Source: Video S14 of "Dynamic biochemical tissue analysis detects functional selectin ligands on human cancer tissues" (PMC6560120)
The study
The authors perfuse microspheres coated with a selectin or an antibody over sections of human tissue in a parallel plate flow chamber, at a defined wall shear stress, to test for selectin ligands that work under flow. They call the method dynamic biochemical tissue analysis (DBTA).

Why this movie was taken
It belongs to a comparison of several cancer types. The tissue is a formalin-fixed, paraffin-embedded, deparaffinised section of human lung papillary adenocarcinoma, not treated with sialidase; a companion movie shows sialidase-treated tissue. The probes are 10 µm polystyrene microspheres coated with human P-selectin, perfused at 500,000 probes/mL and 0.50 dyne/cm². Single greyscale panel from an inverted microscope, with no fluorescent marker; probes appear as small black circles over the grey tissue. The methods give 10 frames per second for adhesion videos, but the real time between frames of this file is not stated. No clock, scale bar or flow direction is given.

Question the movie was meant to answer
Do P-selectin-coated probes interact with this tissue under flow, and if so, where and how (passing, rolling, pausing or staying in place)?

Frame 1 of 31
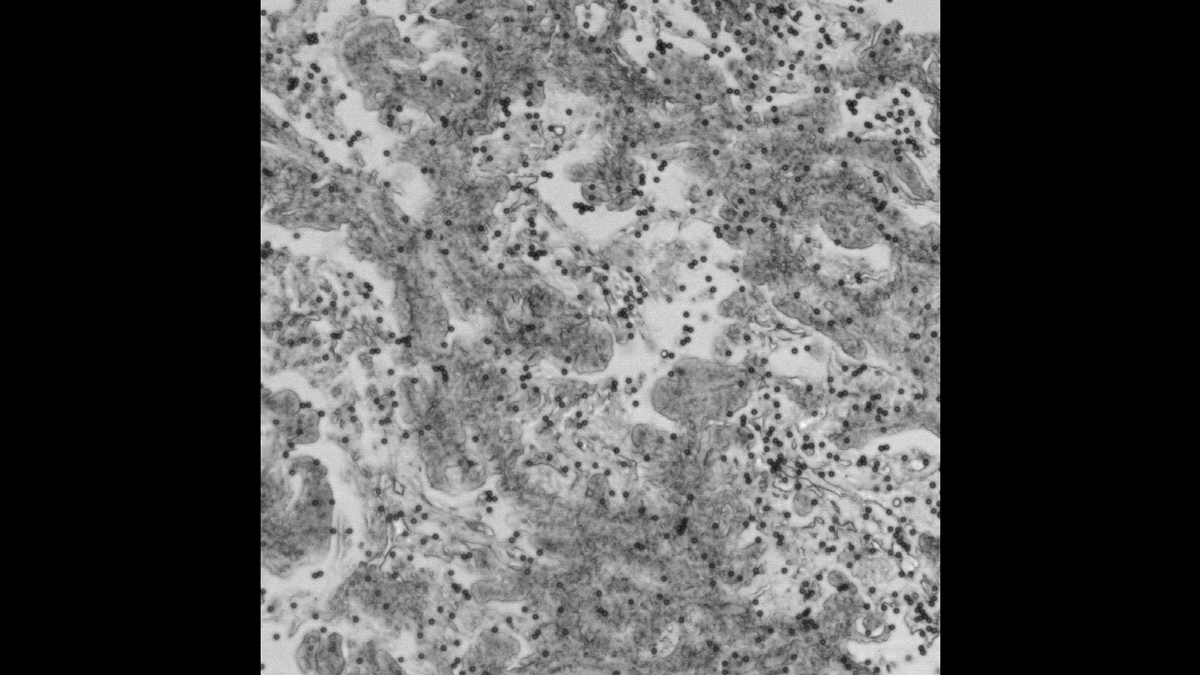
This is a fixed section of lung papillary adenocarcinoma, so nothing in it is alive; what it can still offer is surface glycans on tumour epithelium, stroma and any trapped leukocytes. In life, P-selectin on activated platelets and endothelium binds sialylated, fucosylated glycans such as sialyl Lewis x, classically on leukocyte PSGL-1, and some carcinoma mucins, sulfatides and glycosaminoglycans can also engage it. Its bonds form and break quickly, letting cells tether and roll under flow. Here the roles are reversed: P-selectin rides on the microspheres, and the tissue, with its sialic acids intact, must supply ligands able to catch a moving probe at 0.50 dyne/cm².

The tumour forms compact, rounded epithelial fronds separated by cleared spaces and looser, fibrous-looking areas, probably stroma. Hundreds of P-selectin probes already lie across it, so perfusion was under way before this frame. They seem more crowded over the loose areas and along some tissue margins, and sparser over many compact fronds, perhaps because ligand is richer there or because uneven relief traps probes. Some sit over apparently tissue-free gaps, where they may be passing, settled or held nonspecifically. One frame cannot separate bound from moving probes; displacement in later frames must decide.

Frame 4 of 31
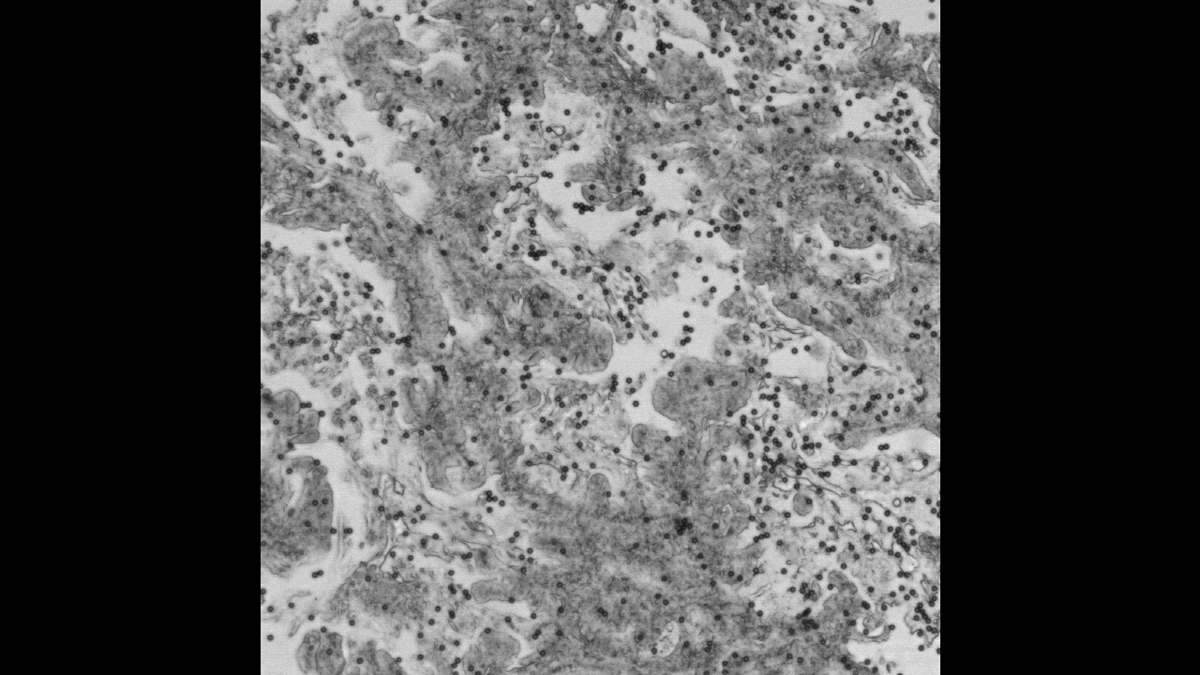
The P-selectin probes now separate into three groups: held, creeping and passing. Of those that can be followed through the interval, about 400 keep their positions to within a third of a diameter, over a hundred creep the same way at under about one diameter per frame, and a few tens pass at several diameters per frame. The shared direction must be downstream. The held contacts, many in the loose, fibrous areas and along frond margins, resist the flow, as they would if tissue ligands re-formed bonds as fast as they broke, though trapping in uneven relief could do the same.

Creeping occurs on compact tumour epithelium as well as in loose areas. On the rounded frond at the lower edge of the large central gap, one probe advances about a diameter in three frames. Over the gap, a pair of probes travels nearly five diameters between two frames while a neighbour creeps about 0.3 diameter per frame. Such slow travel fits rolling, but sliding along the surface remains possible.

Some probes in the cleared gap also stay fixed, so holding there may be nonspecific or on thin residue, and immobility alone does not prove P-selectin-ligand binding.

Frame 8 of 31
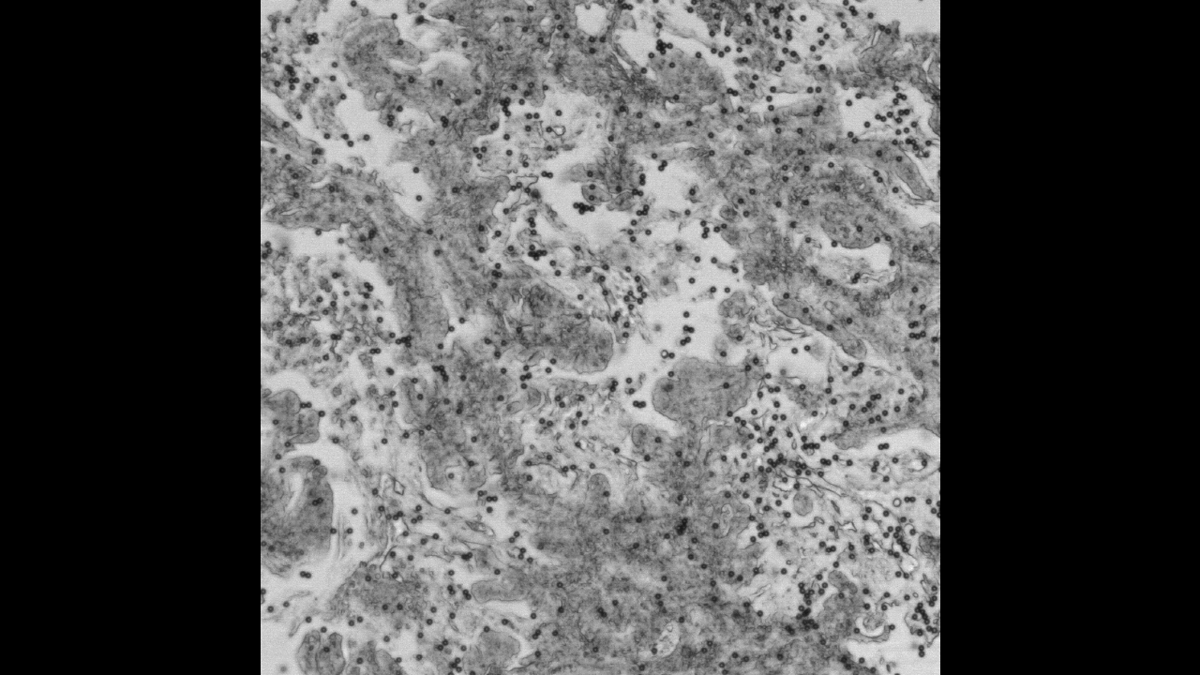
The P-selectin probes continue to show three behaviours, now with a usable comparison of speeds on two surfaces. On the rounded epithelial frond, the creeping probe covers about one and a half diameters in four frames, roughly 0.35 diameter per frame. A touching pair overtakes it across the same frond at about six diameters per frame. Over the central gap, another creeping probe advances about 0.4 diameter per frame while a passer crosses nearby at about three. Both creepers are therefore slowed far below free passage, as repeated bond breaking and re-forming would do. Because the speed is similar over epithelium and over apparently bare surface, nonspecific drag, or ligand on thin residue in the gap, remains a serious alternative.

A short chain of probes in the gap stays put, as do many in the fibrous areas. At the neighbouring tissue edge, probes regroup into a tighter cluster, probably arriving and pausing against the margin or each other. On the large lower frond, a single passing probe runs alongside the dark cluster and emerges downstream, while the cluster itself keeps its form. Flow thus reaches these held probes without dislodging them.

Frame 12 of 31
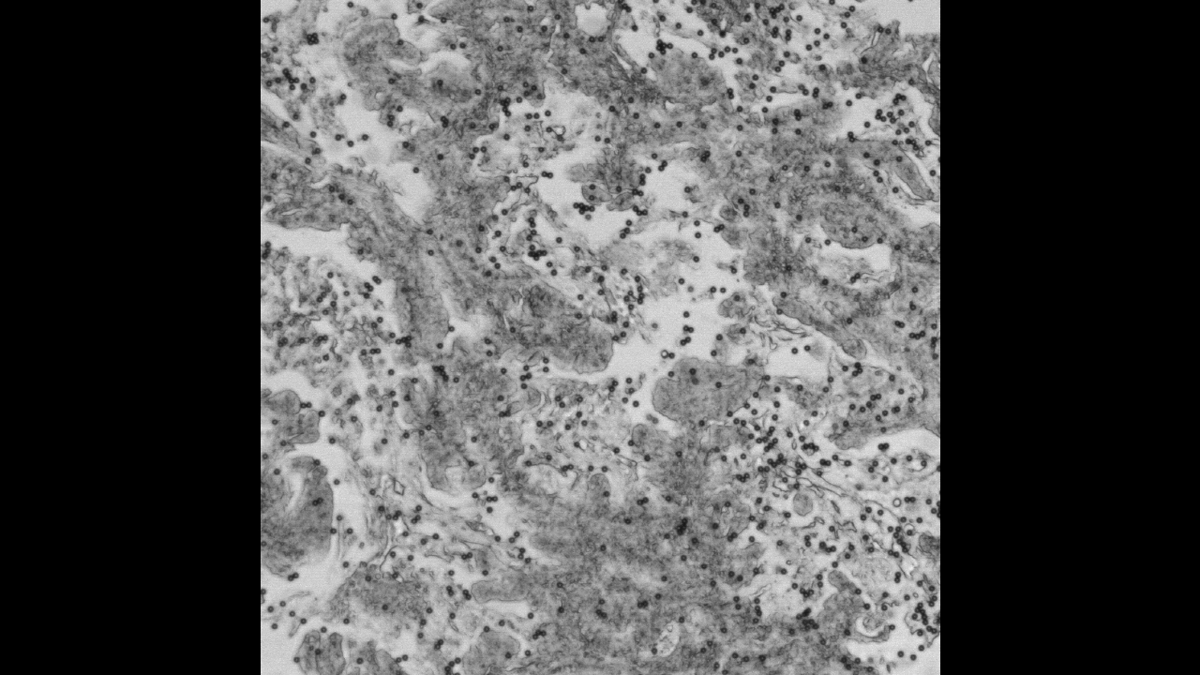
A P-selectin probe now lets go of the tumour epithelium, which shows directly that a held contact can be reversible. At the upper margin of the rounded frond, a probe that had barely moved since frame 1 starts off at about one diameter per frame and then runs across the frond at about 2.7. Rupture of its last bonds would free it this way, though slipping off a raised edge could too. If the file keeps 10 frames per second, a free probe beside the surface should move roughly two diameters per frame, so after release it is essentially carried by the flow. Another probe crosses the frond at about six diameters per frame, probably higher in the stream.

On the same frond the creeping probe continues at about 0.3 diameter per frame; since frame 1 it has covered nearly four diameters. Slowing that lasts so long fits rolling on short-lived bonds to frond glycans better than a single pause, although nonspecific drag could also sustain it. Over the central gap, the creeping probe slows to about 0.2 diameter per frame as it nears a held one.

A further probe stays put at the frond margin, as do most in the adjoining fibrous area and the dark cluster on the large lower frond.

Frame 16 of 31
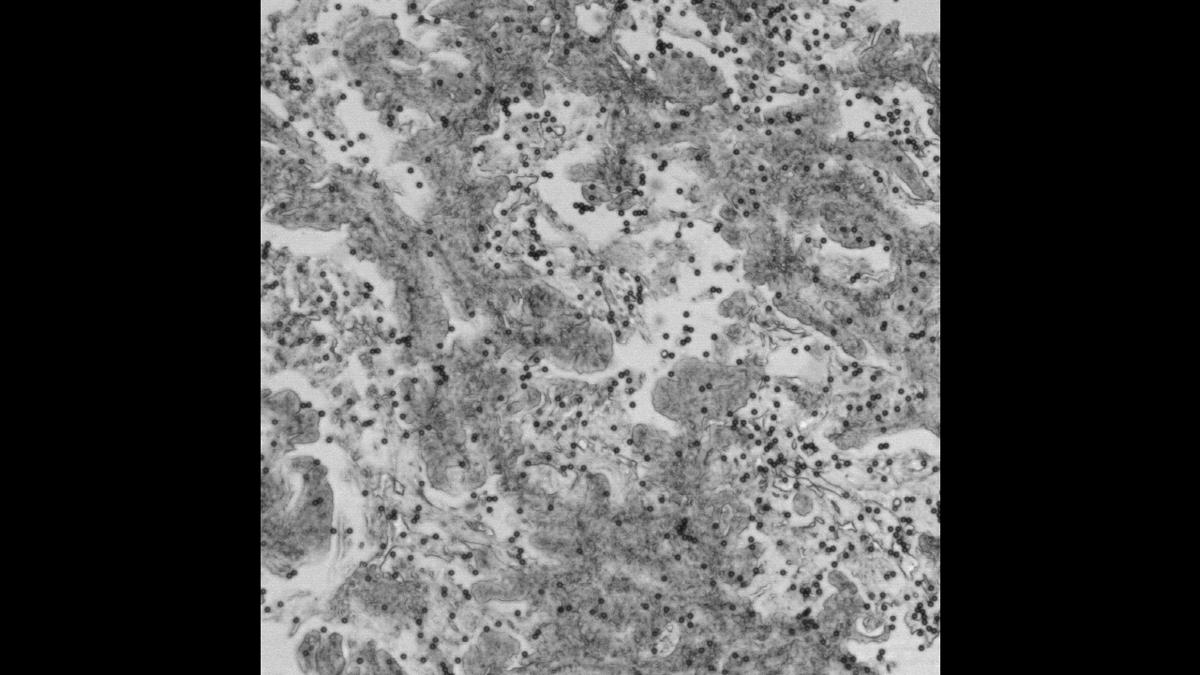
A passing P-selectin probe is now captured on tumour epithelium. It comes onto the rounded frond from the fibrous side at nearly four diameters per frame, slows to about 2.3, and is then down to half a diameter per frame, after which it goes on creeping. Such braking within two frames on the face of the frond is what bond formation would produce, though rough relief could also catch a probe. Nearby, the older slow probe advances about one and a half diameters in four frames.

On the compact epithelium up and to the side of the central gap, two probes stay fixed. A third, almost stationary there since frame 1, lets go and covers about three and a half diameters in four frames, in uneven steps of about half to 1.3 diameters, slowing as it nears the held pair. Another, if it is the same probe in successive frames, runs through this group at about five diameters per frame. Flow therefore still reaches these probes, and contact strength differs between neighbours, perhaps because ligand is patchy or only some probes touch the surface.

Most probes in the fibrous areas and the dark cluster on the lower frond stay held. The chain in the bare gap also remains fixed, so nonspecific holding is still a live explanation; ligand dependence cannot be settled from this movie alone.

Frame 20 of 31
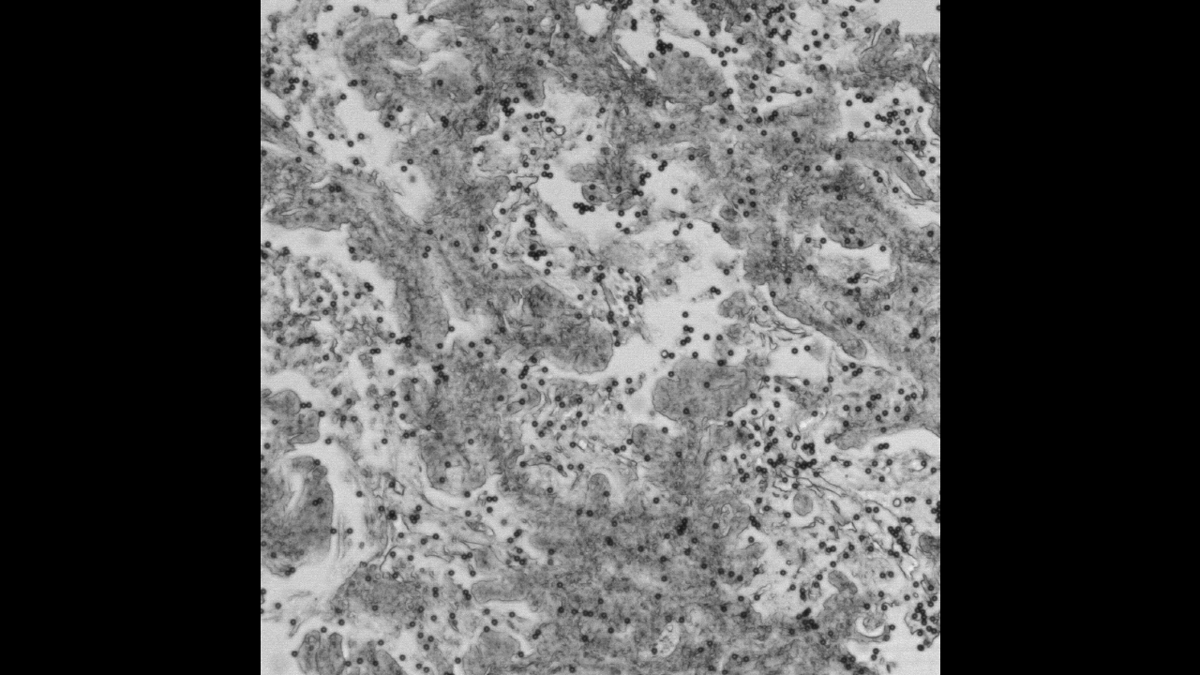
P-selectin probes on the same epithelium show both free passage and lasting contact. On the large lower frond, a small group of about three probes runs past the side of the dark cluster and travels downstream together at a steady three diameters per frame or so, while the compact core stays fixed. The lack of any acceleration suggests an aggregate passing by rather than contacts breaking.

At the upper margin of the rounded frond, a probe slows from over one diameter per frame to nearly none. Bonds accumulating in the contact would brake it this way, but so would a raised tissue edge.

On the frond itself, the recently captured probe keeps moving at about 0.7 diameter per frame without being swept off. Continuous slow travel after capture is what rolling looks like: bonds must form ahead as others break behind. The older slow probe, which had crept since frame 1, now almost stops. Two probes on one frond, under nearly the same flow, thus differ in how firmly they are held, probably because few bonds act at a time and their number varies, although local relief could also differ.

Most probes in the fibrous area remain held.

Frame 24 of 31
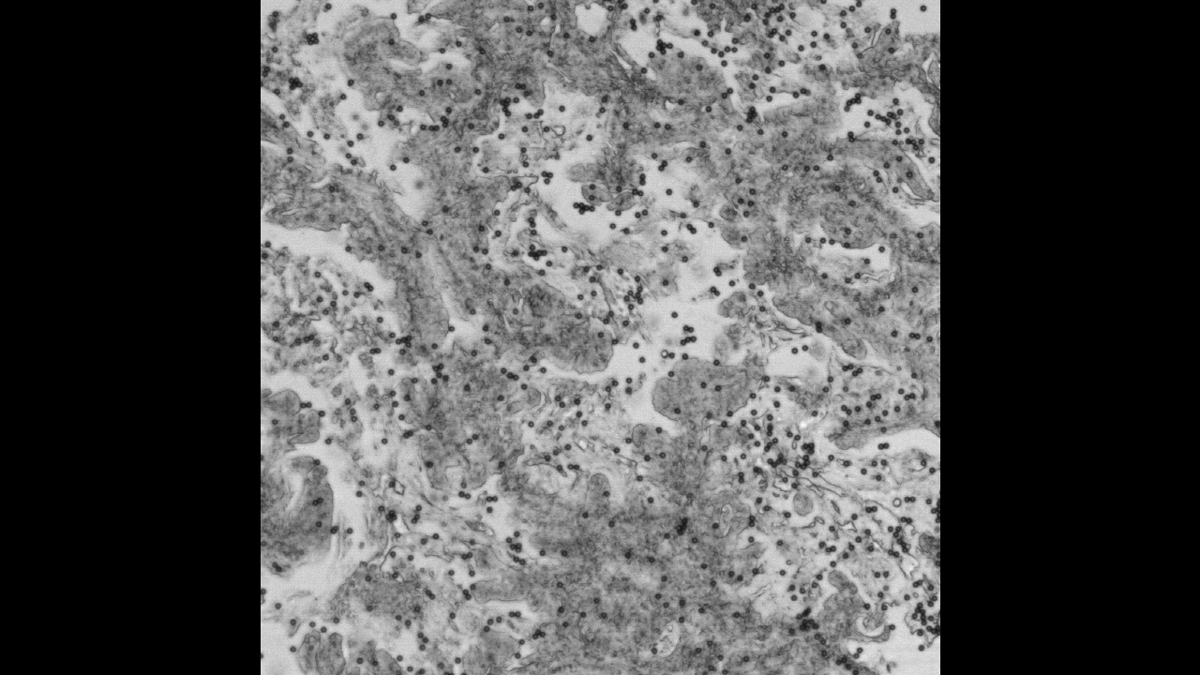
P-selectin probes now leave long-held positions at several places, a clear sign that even lasting contacts can reverse. At the tissue margin along the upper side of the central gap, a probe that had stayed fixed since frame 1 lets go after a slow neighbour had crept up against it. It moves downstream at roughly one to one and a half diameters per frame and ends against another slow probe. Rupture of a few bonds would do this, but so would a push from the neighbour or slipping off a raised edge. On epithelium farther upstream, a probe that had been creeping breaks away and is carried onto the gap at about two to two and a half diameters per frame.

Over the bare gap, the end member of the fixed chain also releases, then creeps at about 0.4 diameter per frame. Another slow probe closes on the chain in uneven steps and ends touching it. Holding, release and slow travel without visible tissue keep nonspecific drag, ligand on thin residue and crowding as explanations there.

On the rounded frond, the captured probe keeps creeping and the older one stays almost still. At its upper margin the probe that had braked advances less than a diameter, so its arrest is lasting. Most fibrous-area probes and the dark cluster on the lower frond remain held.

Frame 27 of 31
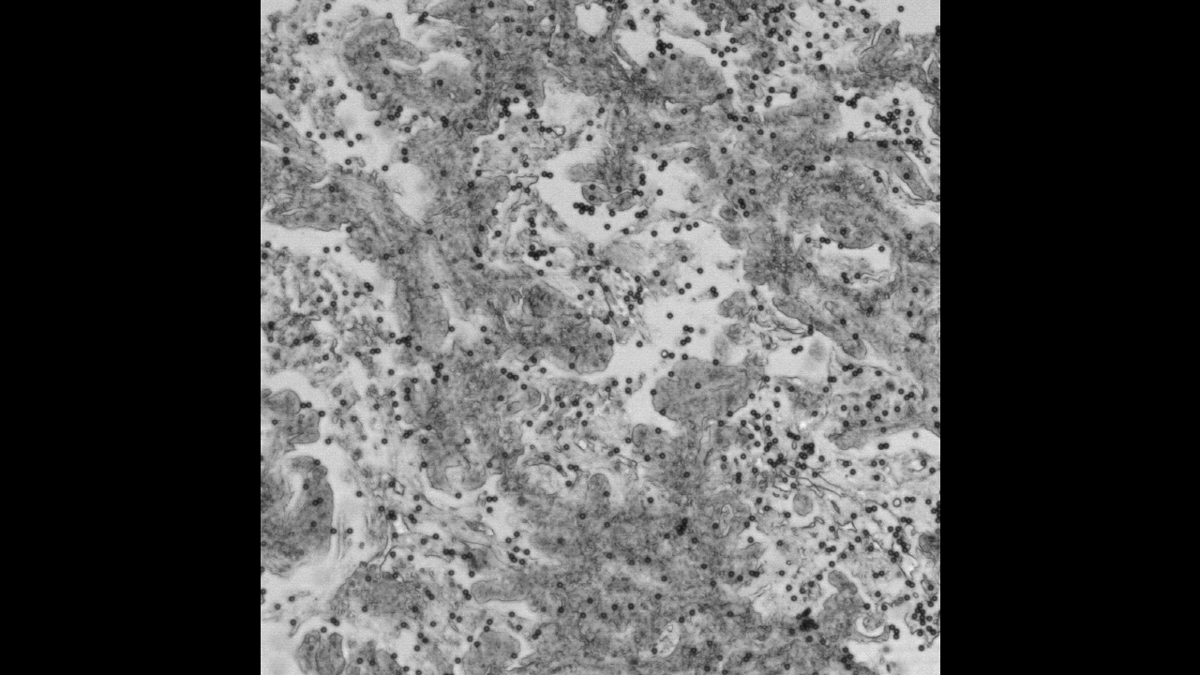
P-selectin probes show more stop-and-go contact, and the same patch now gives a direct speed comparison. Near the upper side of the central gap, a passer overtakes a slow probe that had lingered beside a small flap of tissue. The passer runs on at a steady three to three and a half diameters per frame, while the slow one speeds up past the flap and then brakes, from about 1.3 to 0.3. Because flow there is probably similar, the difference likely lies in surface contact, although the braking site has little visible tissue. The probe carried off the upstream epithelium crosses the gap at a constant 2.4 diameters per frame, as expected if it no longer holds on.

On the rounded frond, the nearly still probe stays put for two more frames, then steps almost a diameter downstream. A passer had already moved on, so collision is unlikely. The rupture and re-formation of a few bonds would give such a step. The captured probe creeps on to the frond's downstream side.

Two stops against other probes prove brief: the margin probe slips past its neighbour and slows again beyond it, and one probe apparently leaves the chain at about three diameters per frame. Crowding therefore delays probes without firmly trapping them. A compact group higher on the tissue also loosens downstream, while the lower frond's dark cluster and most fibrous-area probes remain held.

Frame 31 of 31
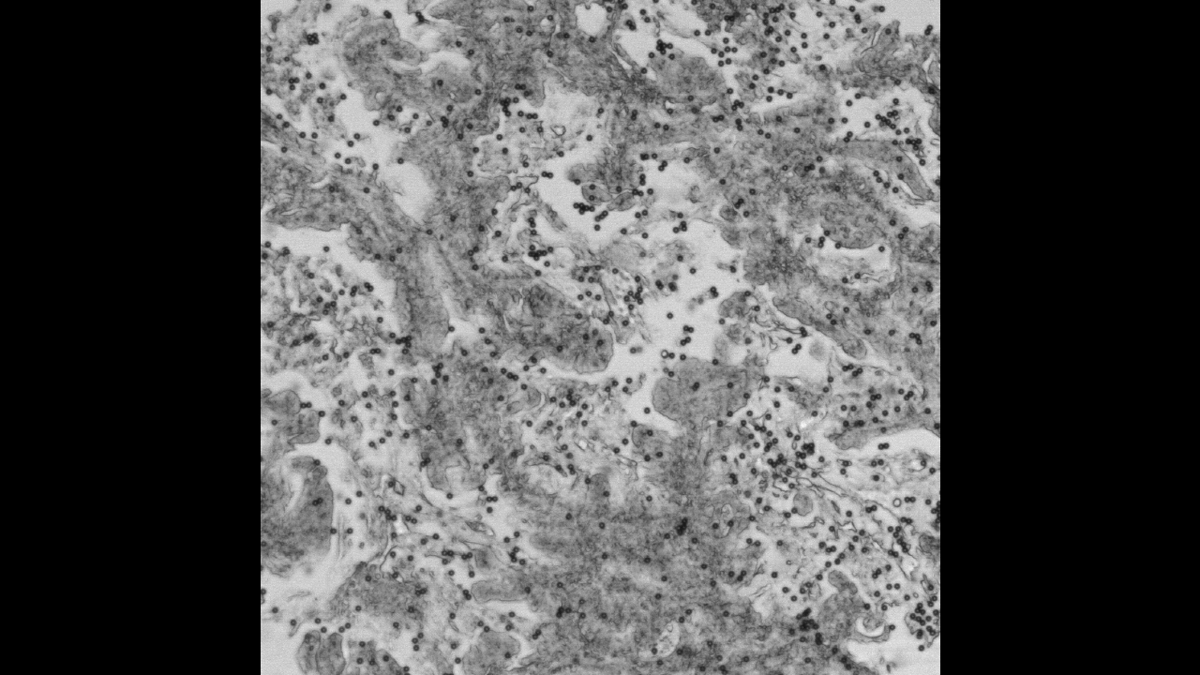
A travelling P-selectin probe is arrested as it reaches tissue. The probe that had broken from the upstream epithelium crosses the bare gap at about 2.4 diameters per frame, meets a thin, loose patch on the far side, and drops to about 0.3 within two frames. It crossed open ground without slowing and braked at the tissue, which fits new bonds forming there, although the patch edge could also obstruct it.

At the upper side of the central gap, another probe brakes from about one diameter per frame to almost none as it joins two barely moving neighbours; the trio stays together, so crowding may sometimes hold probes longer.

Over the bare gap, slow motion is uneven: one probe advances in irregular steps, and the former chain member has stopped again. The captured probe creeps off the rounded frond onto clear surface at about the same speed. Slow travel does not need visible tissue, so ligand on thin residue or nonspecific drag may act there. On the frond, the probe that had stepped pauses again. The one at its upper margin stays put even when a passer overlaps it, while blurred probes cross above the surface.

Most fibrous-area probes and the lower frond's dark cluster remain held. Probes clearly interact with this section under flow, but whether sialylated ligands are responsible needs the sialidase-treated companion and probe controls.

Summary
The fixed lung papillary adenocarcinoma section acts as a passive adhesive surface. P-selectin sits on the flowing probes, and any tissue glycans that recognise it could catch them. In other systems, quickly forming and breaking selectin bonds produce tethering and rolling.

Perfusion was under way before frame 1, when about 600 probes already lay on the field, most densely in the fibrous, probably stromal areas. In any few frames about 400 probes were held, over a hundred crept downstream at under about one diameter per frame, and a few tens passed, typically at three to four. Over the whole movie only about half of the long-followed probes stayed in place; over two fifths moved more than a diameter. Creeping occurred on compact epithelium, in fibrous areas and over gaps. On the rounded frond, one probe crept, paused and stepped (frames 1–31), one held probe released (frames 8–12), and one passer was captured and then rolled (frames 12–31). Another broke from epithelium, crossed the gap and was arrested at tissue (frames 20–31). The dark cluster on the lower frond never moved, and the tissue itself did not visibly change.

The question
Yes, probes interact with the section under flow, in every way asked about. They stay in place most densely in fibrous areas and along margins; they roll, pause, release and are newly captured on tumour epithelium as well; and others pass freely throughout.

This movie alone does not show which molecules act, since relief, crowding or sticky residue could also hold probes. The sialidase-treated companion, which shows a matching field, helps: roughly 50–100 probes are held, and almost none creep, while passers cross epithelium, fibrous areas and the central gap at nearly constant speed. That makes mere relief or general drag an unlikely cause of most contacts and points to sialic-acid-dependent ligand. Probe supply may differ between the two runs, and its section drifts. P-selectin specificity in this tissue still needs control-protein probes, calcium chelation or P-selectin blockade.

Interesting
First, fibrous areas carry about 1.7 times as many held and creeping probes per area as compact epithelium. Stroma may carry ligand, such as sialylated glycoproteins or trapped leukocytes with PSGL-1, or its relief may help catch probes. Chondroitin sulfate is a P-selectin ligand on some breast cancer cells [PMC3218947], but such chains lack sialic acid, so the loss in the companion argues against them as the main cause. I am confident of the pattern but not the cause. Staining the same section for these candidates and digesting each would separate them.

Second, stop-and-go motion appears over epithelium and over apparently bare gap alike: probes creep, pause, release and stop in both. Simulated and real selectin-coated microspheres stop and go in this way, with pauses often borne by one loaded bond [PMC2787012]. The gap may hold thin ligand-bearing residue, because creeping there is also absent from the companion. My confidence is moderate for bond-mediated rolling and low for residue. Filming at a higher frame rate, at several shear stresses and with P-selectin blocked, and staining the gap, would test this.

Third, probes slow or stop beside held probes, as in the trio at frame 31, yet a probe held since frame 1 let go after a neighbour crept up to it. Held probes may shelter neighbours from flow, stick to them, share a sticky patch, or be pushed off. My confidence is moderate for the association and low for the mechanism. Varying probe concentration and comparing stops near to and far from held probes, with control probes, would help.

